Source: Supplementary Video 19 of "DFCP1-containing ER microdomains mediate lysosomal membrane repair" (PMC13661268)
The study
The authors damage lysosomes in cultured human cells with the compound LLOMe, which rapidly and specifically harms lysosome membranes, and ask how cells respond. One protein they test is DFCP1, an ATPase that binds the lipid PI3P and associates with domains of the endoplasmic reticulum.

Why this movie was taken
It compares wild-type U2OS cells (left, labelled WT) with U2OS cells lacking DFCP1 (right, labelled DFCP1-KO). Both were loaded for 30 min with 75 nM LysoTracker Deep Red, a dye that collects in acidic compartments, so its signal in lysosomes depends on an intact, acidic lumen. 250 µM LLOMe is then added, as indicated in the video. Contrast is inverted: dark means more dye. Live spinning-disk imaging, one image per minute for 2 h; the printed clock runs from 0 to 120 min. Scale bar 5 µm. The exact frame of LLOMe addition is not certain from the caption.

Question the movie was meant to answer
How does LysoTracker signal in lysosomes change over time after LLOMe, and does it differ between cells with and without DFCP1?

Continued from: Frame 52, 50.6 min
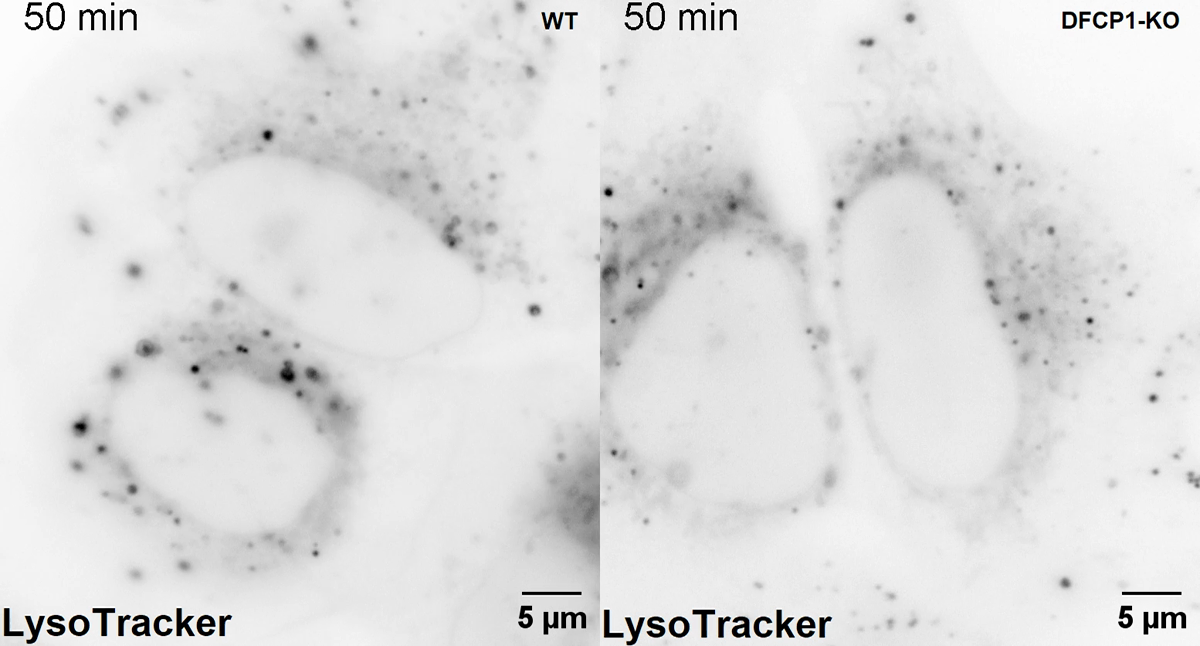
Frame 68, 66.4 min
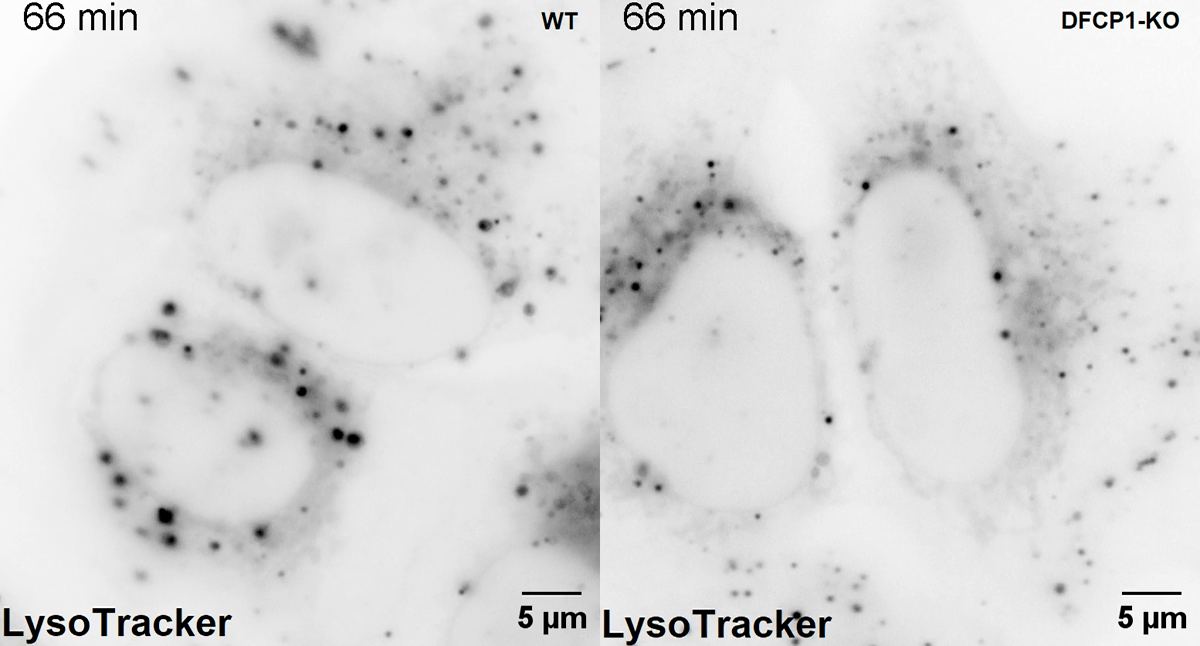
Wild-type lysosomes are now re-acidifying more broadly. In the upper cell, intense puncta appear in a row beside the nucleus between about 55 and 61 min on the clock, with more in the surrounding cytoplasm by 66 min, while the nuclear outline stays similar. Intense wild-type puncta nearly double over this interval. That fits resealed lysosomes rebuilding their gradient, though transport into the plane could contribute. Diffuse label does not fall as puncta gain; it rises slightly in both genotypes, even over the nuclei, so local haze is not visibly being drained, and a shared focus or signal change may exaggerate the gain. My earlier view that recovery was mainly into fewer, larger compartments needs widening, since many small lysosomes here regain dye too.

In the lower cell, acidic bodies appear to travel along the nuclear edge while staying labelled. One near the opposite side looks larger by 61 min, perhaps through fusion or clustering, and remains intense.

Knockout cells also gain distinct small puncta from about 60 min, beside both nuclei and in the periphery, so recovery without DFCP1 is probably under way. It looks weaker and patchier, and haze around the left nucleus thickens. The wild-type lead is firmer, but still rests on few cells.

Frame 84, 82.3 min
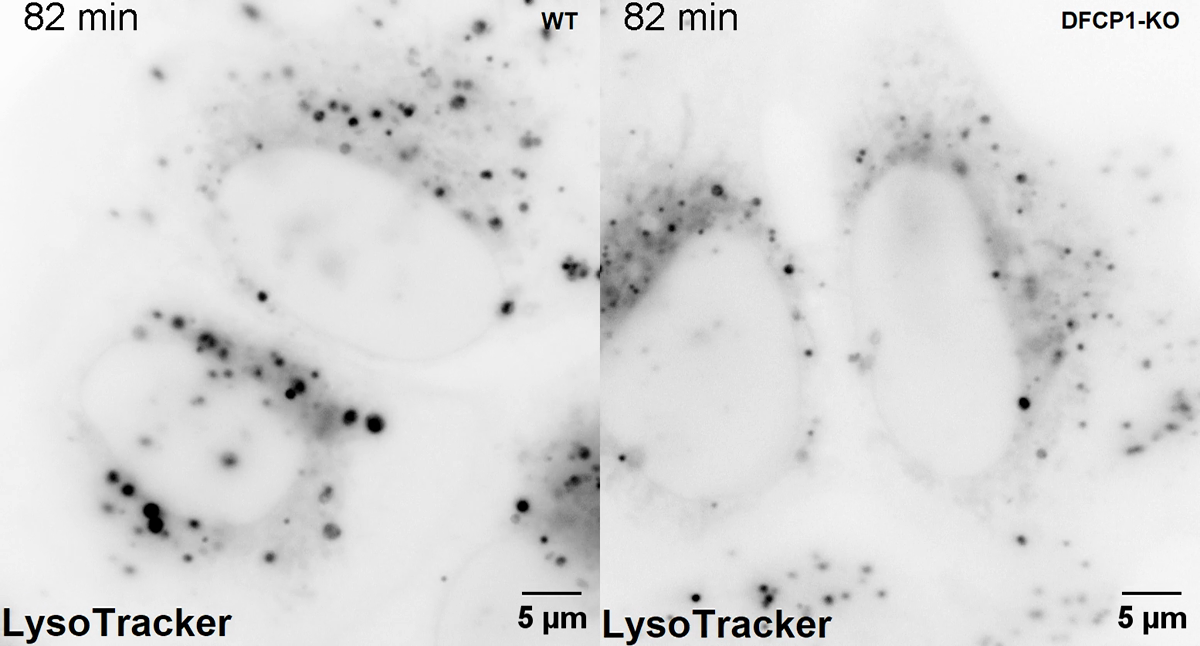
Wild-type lysosomes go on regaining acid, and the lower cell now concentrates it in large, round compartments. Two strongly labelled bodies along its outer edge come into contact by 71 min on the clock and enlarge, but stay distinct through 82 min, so they are probably tethered or clustered rather than fully fused. Beside the upper edge of that nucleus, a pale, lumpy body gains dye between 69 and 74 min, through refilling or smaller lysosomes gathering there.

Recovery is decided lysosome by lysosome: at the cell's tip, a pale vesicle touches an intensely labelled one, travels outward with it and then separates, still pale. It probably remains leaky or pumps poorly. The upper wild-type cell and the neighbour at the field edge also hold more distinct acidic puncta.

Knockout lysosomes also regain dye at first: small puncta within the left perinuclear haze and beside the right nucleus become more numerous and intense until about 76 min. They then weaken by 82 min, so that gain is not secure. A larger intense body beside the right nucleus appears only in the last few minutes, so it could have moved in. Wild type widens its lead, chiefly in large acidic compartments, though still across few cells.

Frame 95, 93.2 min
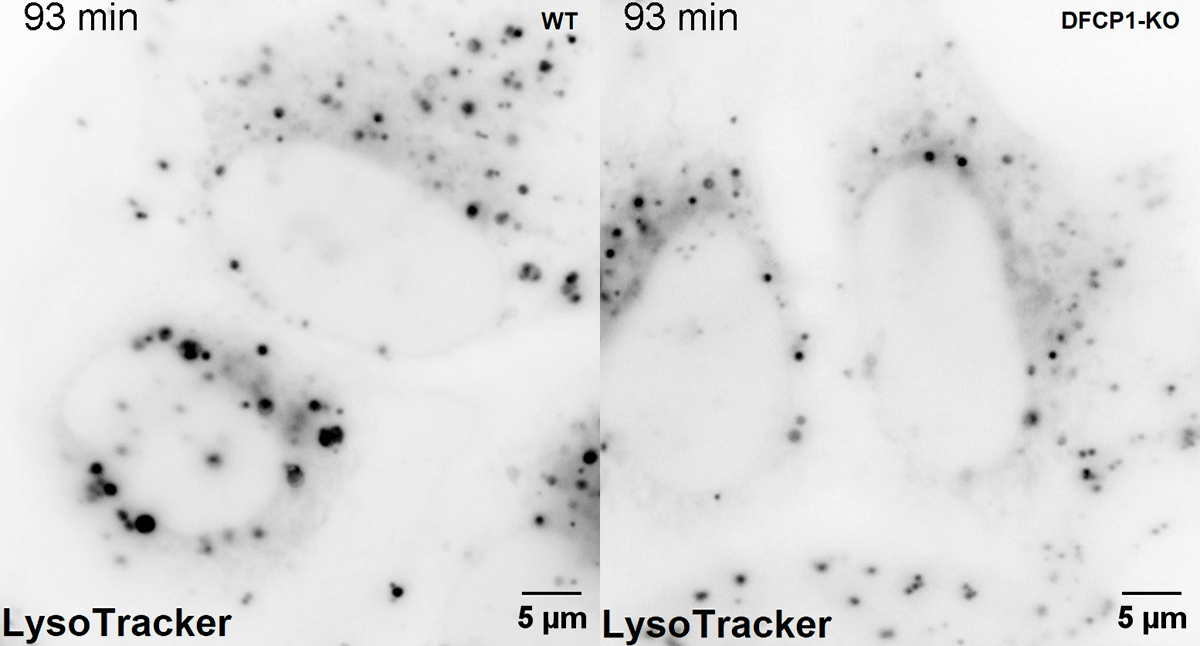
Wild-type lysosomes stay acidic while some merge, so recovery now includes remodelling. In the lower cell, the two large bodies I called probably tethered blend into one outline at about 86 min on the clock, pass through an elongated shape, and form a single round, intense compartment by 91 min. That sequence fits membrane fusion followed by rounding, although overlap in depth is not excluded. The pair at the cell's tip instead draws inward and comes together by 86 min, but remains lobed, so it is probably only clustered.

Beside the same nucleus, a patchy body carries intense label on one side from 89 min, perhaps from an acidic lysosome docked against a poorly acidified one.

In the knockout, haze around the left nucleus thins while rounder puncta stand out, and two intense ones appear above the right nucleus, consistent with slow recovery. The larger body beside the right nucleus shifts along its edge, then blurs and pales at about 87 min and stays in place as a diffuse, weaker body. Leakage or a small move out of focus could explain that, so it is no secure sign of lasting refilling. Wild type still leads in large acidic compartments.

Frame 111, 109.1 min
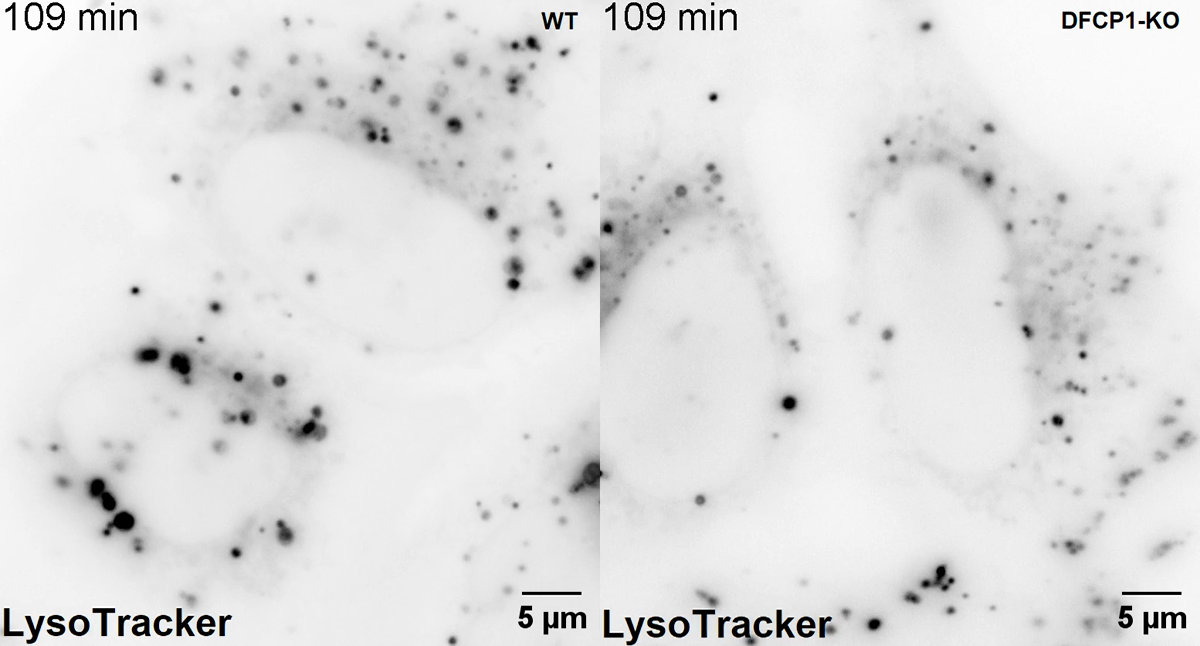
Lysosomes mostly hold rather than extend their recovery: wild type keeps its number of intense puncta, while the knockout loses about a fifth. Yet the knockout now gives its best single example of refilling. A weakly labelled body beside the left knockout nucleus gains dye steadily, almost threefold from 93 to about 107 min on the clock, and then stays intense. So smooth a rise in one tracked body is hard to explain by focus flicker, so resealing and proton pumping probably do not strictly require DFCP1, though merging with other lysosomes could contribute. In the knockout cell at the lower edge, acidic puncta gather into a tight cluster from about 101 min. Elsewhere the knockout's lysosomes stay mostly small, and those around the left nucleus become fewer and paler.

In the lower wild-type cell, the large fused body remains round and intense, and smaller acidic lysosomes line up against it by 109 min. Pale vesicles on the opposite side of the nucleus crowd together and darken from 104 min, through refilling, clustering or both. The lobed group at the cell's tip loosens into intense and pale members, supporting clustering rather than fusion. Across the population, wild type still leads.

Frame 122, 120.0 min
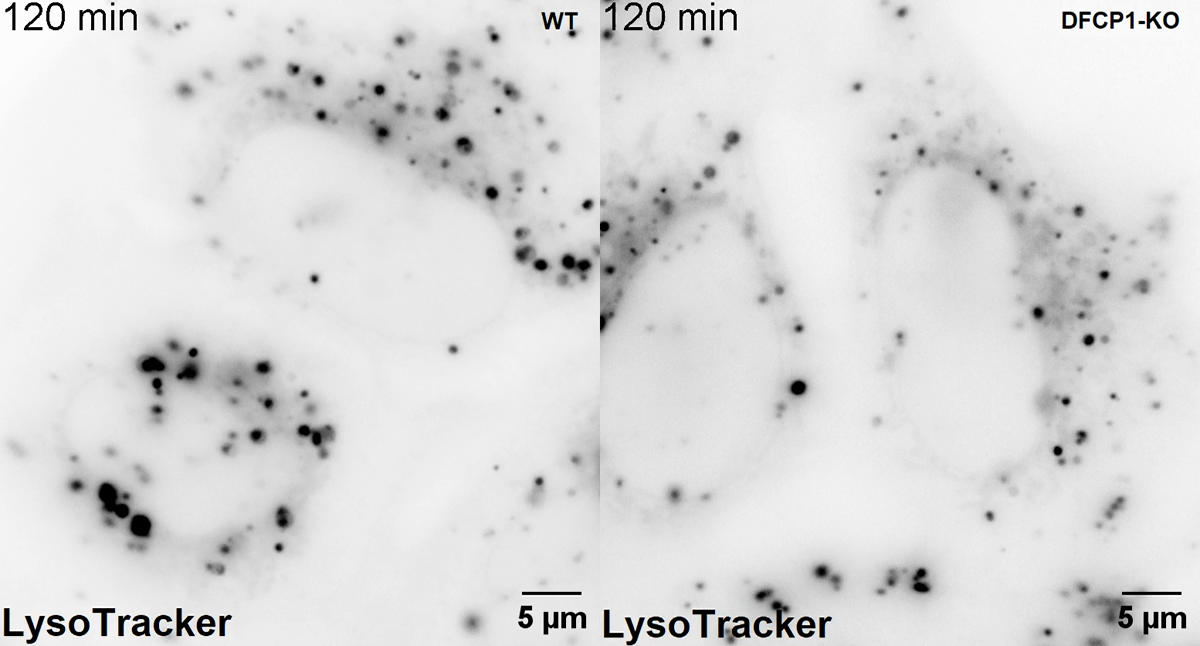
Knockout lysosomes are again gaining acidity, narrowing the wild-type lead. Beside the right knockout nucleus, more intense, rounder puncta stand out from about 115 min on the clock, and several remain at 120, so refilling is likely, though transport into focus could add some. Diffuse label edges up in both genotypes at the same time, so a shared focus or signal change may contribute. The large acidic body by the left nucleus keeps its dye while small lysosomes touch it at 116–118 min; afterwards it is only slightly larger, so a small merger is possible but most contacts look brief. The tight cluster in the lower knockout cell disperses by 113–115 min and its members partly regroup, so it was a reversible gathering of motile lysosomes rather than fusion.

Wild-type lysosomes keep their recovered acid: the large fused body stays intense, a neighbour appears larger, and labelled lysosomes line up beside the upper nucleus.

Overall, both genotypes leak within minutes and regain acidity over the following hour or more. Without DFCP1, recovery looks slower and patchier but not abolished, a difference needing quantification across more cells.

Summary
Lysosomes hold LysoTracker only while the V-ATPase pumps protons in and an intact membrane retains them. Before LLOMe (0–3 min on the clock), both genotypes carry many compact acidic puncta, and diffuse label is already rising. LLOMe, which cathepsin C turns into membrane-breaking polymers inside lysosomes [PMC12871838], apparently arrives between the 3 and 4 min images. Intense puncta then fade, in wild type probably from 4 min and to about a third by 8 min, more slowly in the knockout, which keeps about two-thirds at 11 min. Diffuse label peaks at about 10–16 min, then thins in both. By 30–35 min both genotypes are at their lowest, with only a minority of lysosomes acidic and motile. Single wild-type lysosomes regain dye from about 40 min and many do by 55–66 min, probably through resealing and renewed pumping. Some cluster, and two apparently fuse by 91 min. Knockout lysosomes gain dye from about 60 to 76 min, sag, and gain again at 115–120 min; one refills steadily from about 90 to 107 min. Their recovered compartments are mostly smaller.

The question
The movie answers partly. In both genotypes LysoTracker signal in lysosomes drops within minutes of LLOMe (6 min), stays low (28–35 min) and later returns. The initial loss does not show greater sensitivity without DFCP1; it is slower there. The return differs: at 82 min wild-type cells have regained most of their starting number of intense lysosomes, often in larger form, whereas the knockout has about two-thirds, mostly small; by 120 min its number has largely caught up, but not its large compartments. This suggests that DFCP1 speeds recovery but is not strictly required. A companion movie points the same way: cells with full-length DFCP1 regain large acidic bodies, while those whose DFCP1 cannot bind ER stay dim for over an hour. With few cells per genotype, focus and cell shape changing, and diffuse signal rising together in both fields at about 57–73 and 115–120 min, the difference needs quantification. LysoTracker also cannot separate membrane resealing from restored proton pumping.

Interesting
1. Recovered wild-type lysosomes are often larger than those before LLOMe: typical labelled diameter rises from about 0.6 to 0.95 µm by 82 min, while the knockout's stays near 0.7–0.8 µm through 120 min. Fusion, swelling or slow reformation of small lysosomes could explain this. I am fairly confident of the enlargement, less of its cause, and brighter bodies look somewhat larger. Loading separate lysosome pools with two dextrans would test content mixing, and LAMP1 imaging would measure size independently of acidity.

2. Neighbouring lysosomes differ in fate: some stay acidic at 28 min while most are pale, one wild-type body refills and pales again by 44 min as its neighbour fills and stays filled, and pale and intense ones touch without equalising. They may differ in cathepsin C activity, buffering or repair. The heterogeneity is clear, its cause is not. Imaging galectin-3 and a cathepsin C activity probe with LysoTracker in single lysosomes could separate these.

3. Thread-like structures around knockout nuclei are faintly present before LLOMe and sharpen after it (4–11 min), perhaps mitochondria or ER binding free dye. LLOMe leakage may feed them but did not create them, and focus changed too. Co-imaging mitochondrial and ER markers, with a dye-free focus reference and a no-LLOMe control, would test it.

